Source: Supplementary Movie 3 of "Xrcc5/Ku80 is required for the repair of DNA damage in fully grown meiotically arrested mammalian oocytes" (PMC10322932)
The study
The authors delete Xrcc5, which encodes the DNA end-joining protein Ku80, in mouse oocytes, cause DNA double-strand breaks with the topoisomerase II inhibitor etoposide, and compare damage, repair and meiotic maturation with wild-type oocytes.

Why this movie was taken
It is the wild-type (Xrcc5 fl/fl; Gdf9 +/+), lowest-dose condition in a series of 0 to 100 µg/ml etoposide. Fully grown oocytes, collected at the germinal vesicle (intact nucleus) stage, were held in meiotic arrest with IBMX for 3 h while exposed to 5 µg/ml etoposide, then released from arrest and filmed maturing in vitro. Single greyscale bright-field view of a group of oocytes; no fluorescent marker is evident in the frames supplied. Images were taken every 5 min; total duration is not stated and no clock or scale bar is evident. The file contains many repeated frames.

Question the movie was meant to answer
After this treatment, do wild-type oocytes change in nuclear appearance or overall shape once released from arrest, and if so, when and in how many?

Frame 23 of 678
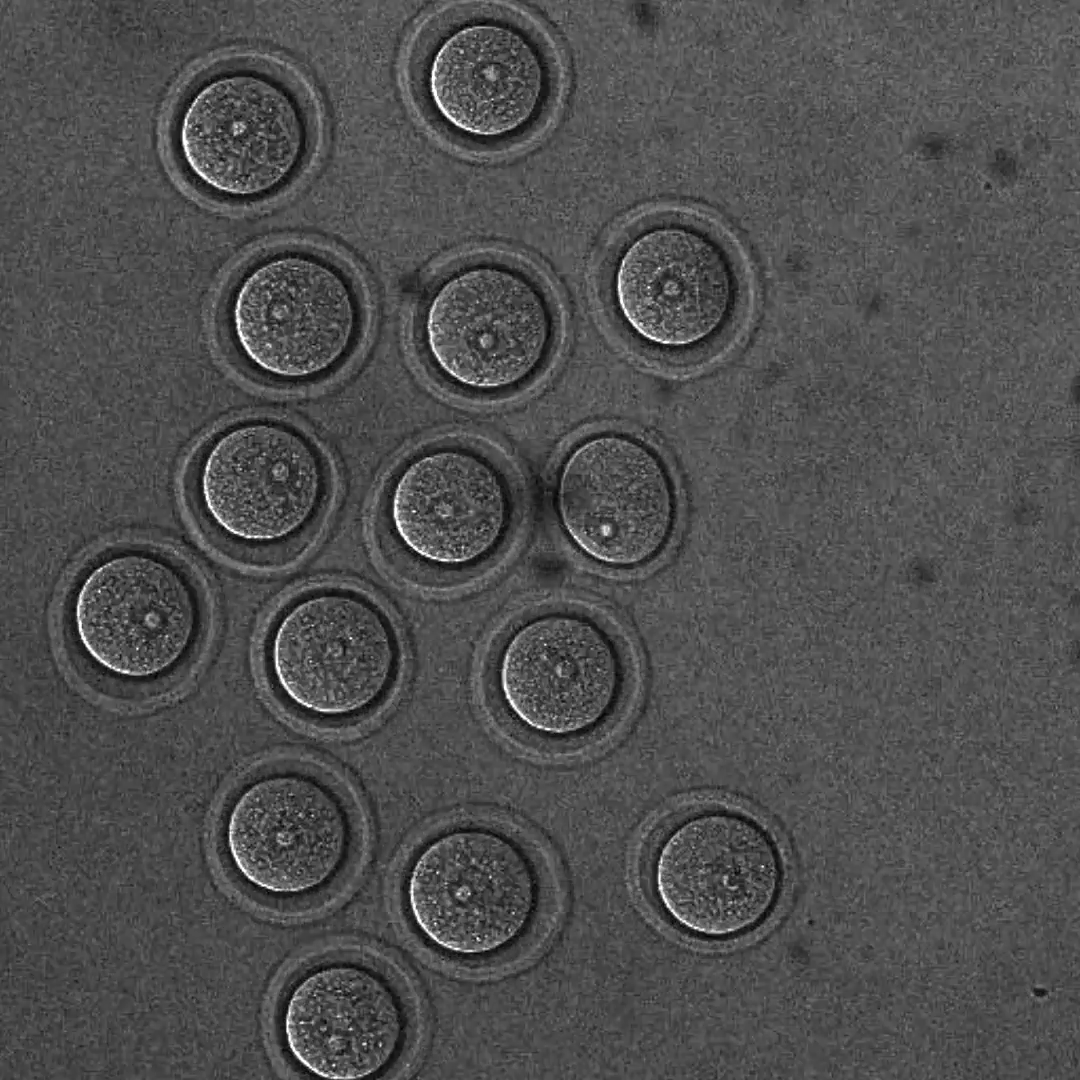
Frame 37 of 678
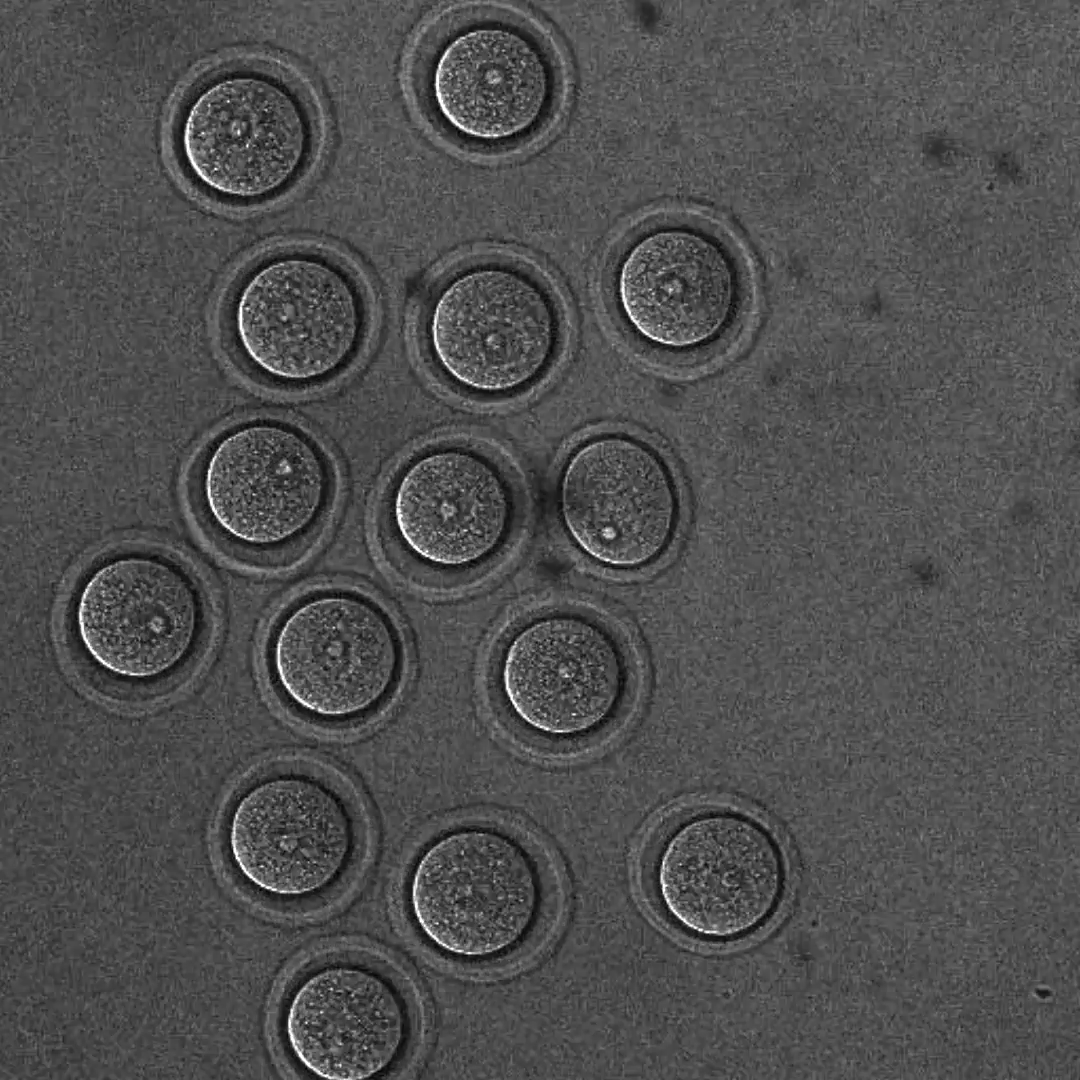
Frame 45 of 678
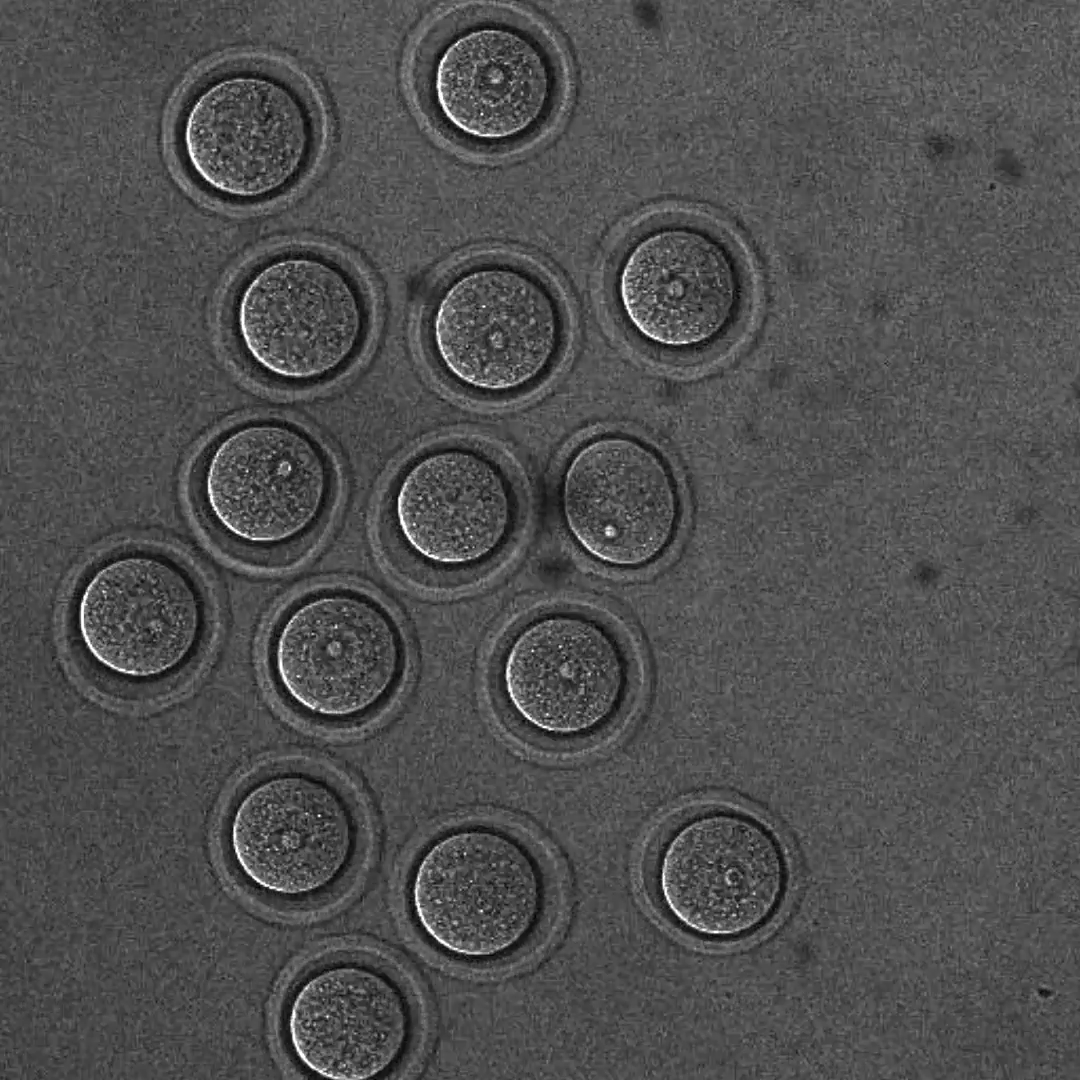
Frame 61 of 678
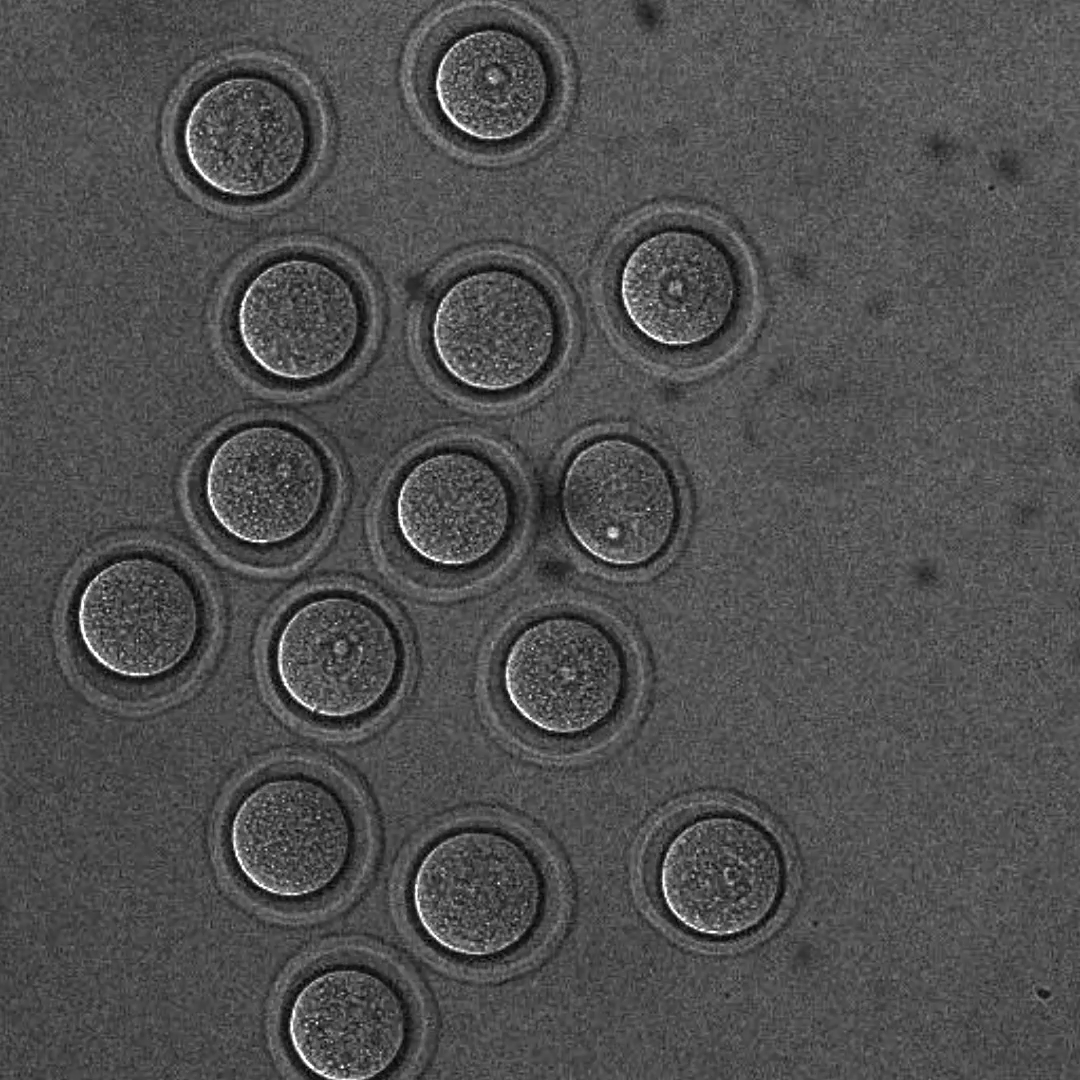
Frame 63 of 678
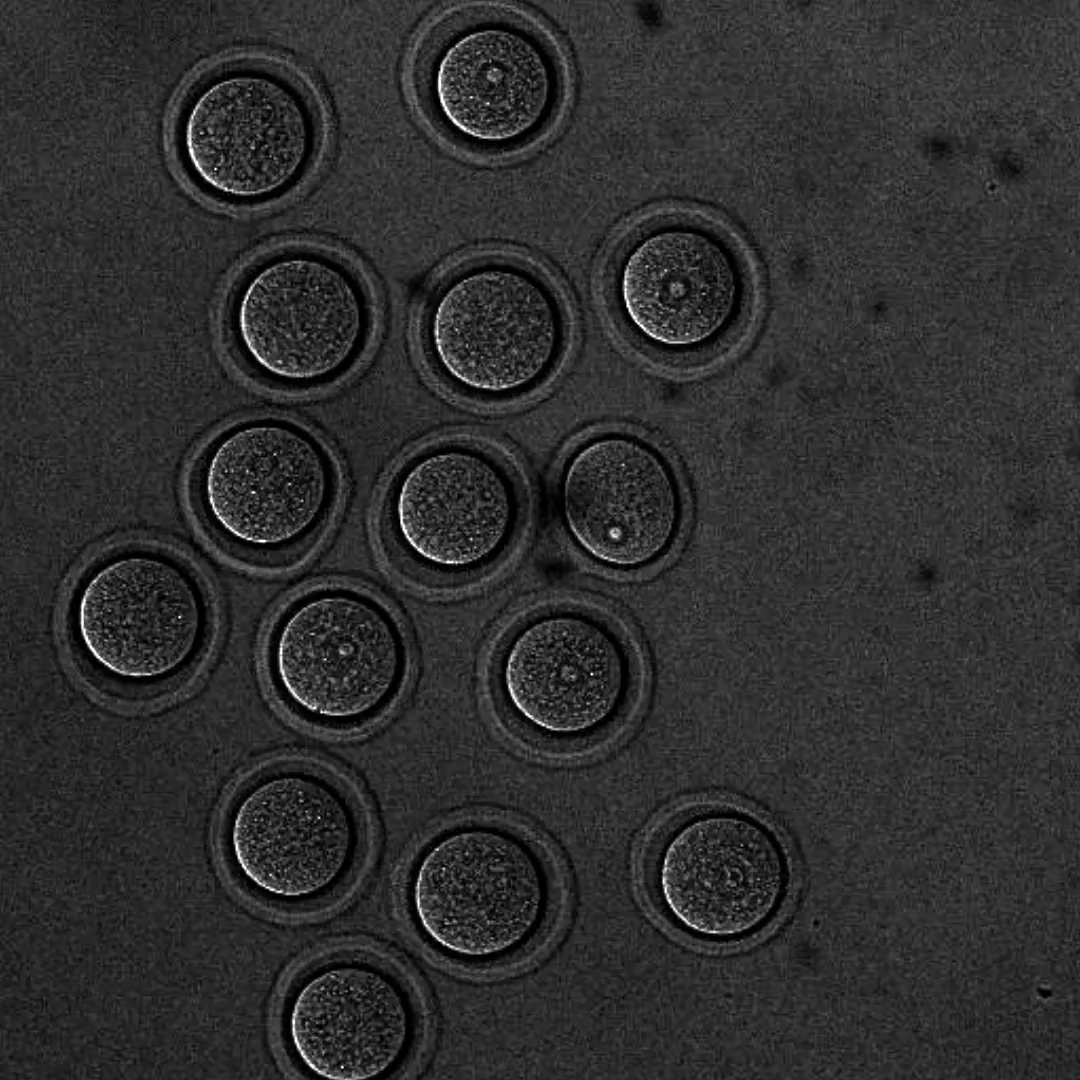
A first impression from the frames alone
Lowest etoposide dose lets nearly all wild-type oocytes enter M phase, but none visibly divides. Frames: thirteen, probably fourteen, of fifteen oocytes lose the nucleolus, yet none shows a convincing polar body, cortical bulge or furrow by the end, about 13.2 h at 5 min per distinct image. Inference: the limiting step at this dose lies after nuclear breakdown and before or at anaphase I, even with Ku80 present. Known from other work: the oocyte G2/M damage checkpoint is weak, and damage can sustain spindle assembly checkpoint activity. Alternatives are direct topoisomerase II inhibition preventing chromosome resolution, weaker culture conditions in this run, or delay beyond the end of filming.

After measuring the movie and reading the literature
Low-dose etoposide oocytes start meiosis but don't divide
After a 3 h low dose of a DNA-breaking drug, at least 13 and probably 14 of 15 normal mouse oocytes in this movie lost their nucleus but 0 of 15 visibly divided in about 13 hours, whereas 9 of 12 untreated oocytes divided in a movie of the same length; the paper itself states and plots this result.

What cannot be shown comes first. This bright-field movie has no DNA, spindle or checkpoint marker and stops at about 13.2 h, so it cannot identify why division fails or separate arrest from a delay of a few hours. No checkpoint rescue was done at this dose in the paper.

What is seen holds. The movie has 159 distinct images. The nucleolus disappears in 14 of 15 oocytes, 13 clearly, between about 45 min and 3 h of filming; one keeps a bright eccentric dot. None of the 15 makes a polar body.

The negative is meaningful because division is seen where it exists. In the equally long untreated wild-type movie 9 of 12 oocytes extrude polar bodies, from about 9-9.5 to 12.9 h, as do 7 of 10 untreated Ku80-null oocytes. A change score gives 1.21-2.07 for the nine dividing controls, 0.64-0.68 for the three others and 0.65-0.83 for all 15 treated oocytes. It has a weakness: in the noisier 10 µg/ml movie it reaches 1.29 in an oocyte with no visible polar body, so across movies the counts by eye carry the claim. No clear division occurs in Ku80-null oocytes at 5 µg/ml (0/15), or wild-type at 10 (0 clear of 11, one ambiguous late bleb) and 50 µg/ml (0 clear of about 23). Granules at oocyte 6 appear too early to be a polar body.

The source paper already reports this. It states that at 5 and 10 µg/ml breakdown is normal, chromosomes align, and almost all treated oocytes fail the MI-to-MII transition while 70% of untreated succeed. Supplementary Figure 3 plots about 3% against 68% in wild type, and its legend cites this movie. The discussion calls it consistent with previous work.

The likely mechanism is also published. After 100 µg/ml for 1 h, oocytes enter M phase, retain checkpoint proteins on kinetochores and extrude polar bodies once the checkpoint is disabled; after 25 µg/ml most remain arrested at 25 h. Extending this to 5 µg/ml for 3 h is inference. Against it, another group found 73.7% of denuded oocytes divide after 10 µg/ml for 2 h, so exposure and culture matter. 

A small open point is why division stays blocked when wild-type γH2AX is said to return to baseline within 6 h; nothing here tests it.

Verdict: a real, well-described observation, already stated and plotted by the authors; low interest.

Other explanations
1. Delay beyond filming (about 10%): untreated polar bodies arise at about 9-13 h, so a delay of a few hours would look identical here. Against: the paper's schedule runs to 16 h after release with about 3% MII; Collins found most still arrested at 25 h, but at 25 µg/ml.
2. Entangled chromosomes or direct topoisomerase II block without the checkpoint (about 10%): not tested here. Against: disabling the checkpoint lets oocytes treated at 100 µg/ml extrude polar bodies; whether they segregate cleanly was not checked by me.
3. Weak culture in this run (about 3%): same-session control not documented. Against: three replicates in Supplementary Fig. 3 and 3/3 other drug movies.
4. Polar bodies hidden by focus (about 2%): control polar bodies lying over the oocyte are visible as rings; oocyte 15 is partly out of view.

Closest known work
Nearest: PMC10322932 (source, opened), the same finding, counted and plotted; nothing is left as new in the observation.
PMC4667640, Marangos 2015 (opened, first part): GV oocytes, etoposide 100 µg/ml 1 h, normal breakdown, under 20% polar bodies v over 80%, checkpoint-dependent; higher dose, mechanism tested.
PMC4659839, Collins 2015 (opened, passages): dose-dependent MI arrest after 15 min etoposide at GV stage, mostly still arrested at 25 h after 25 µg/ml; shorter exposure.
PMC5665484 (opened, passages): Mad1 recruitment to kinetochores and APC inhibition within minutes of etoposide; mechanism.
PMC13490734, 2026 (opened, passages): 10 µg/ml 2 h, 73.7% of denuded oocytes divide, cumulus-enclosed arrest; opposite outcome for denuded oocytes, with different medium, start stage and exposure.
PMC10068936 (opened, passages): 50 µg/ml 30 min, normal GVBD, fewer polar bodies.
PMC8909749 (review, passages): low damage has little effect on resumption.

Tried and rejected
Oocyte 6 granules as a polar body: rejected on timing and size. WT 10 µg/ml corner oocyte as a clear division: left ambiguous. Automated score as a universal detector: rejected, because it overcalls in the noisy 10 µg/ml movie (1.29 without a visible polar body). Frame-difference threshold of 4 gave a false 111 images for that movie; 3 gives 159. Frame 63 jump as a splice: a brightness step. Oocyte 8 as a definite GV-arrested cell: its dot could be nucleolus or inclusion, unresolved.

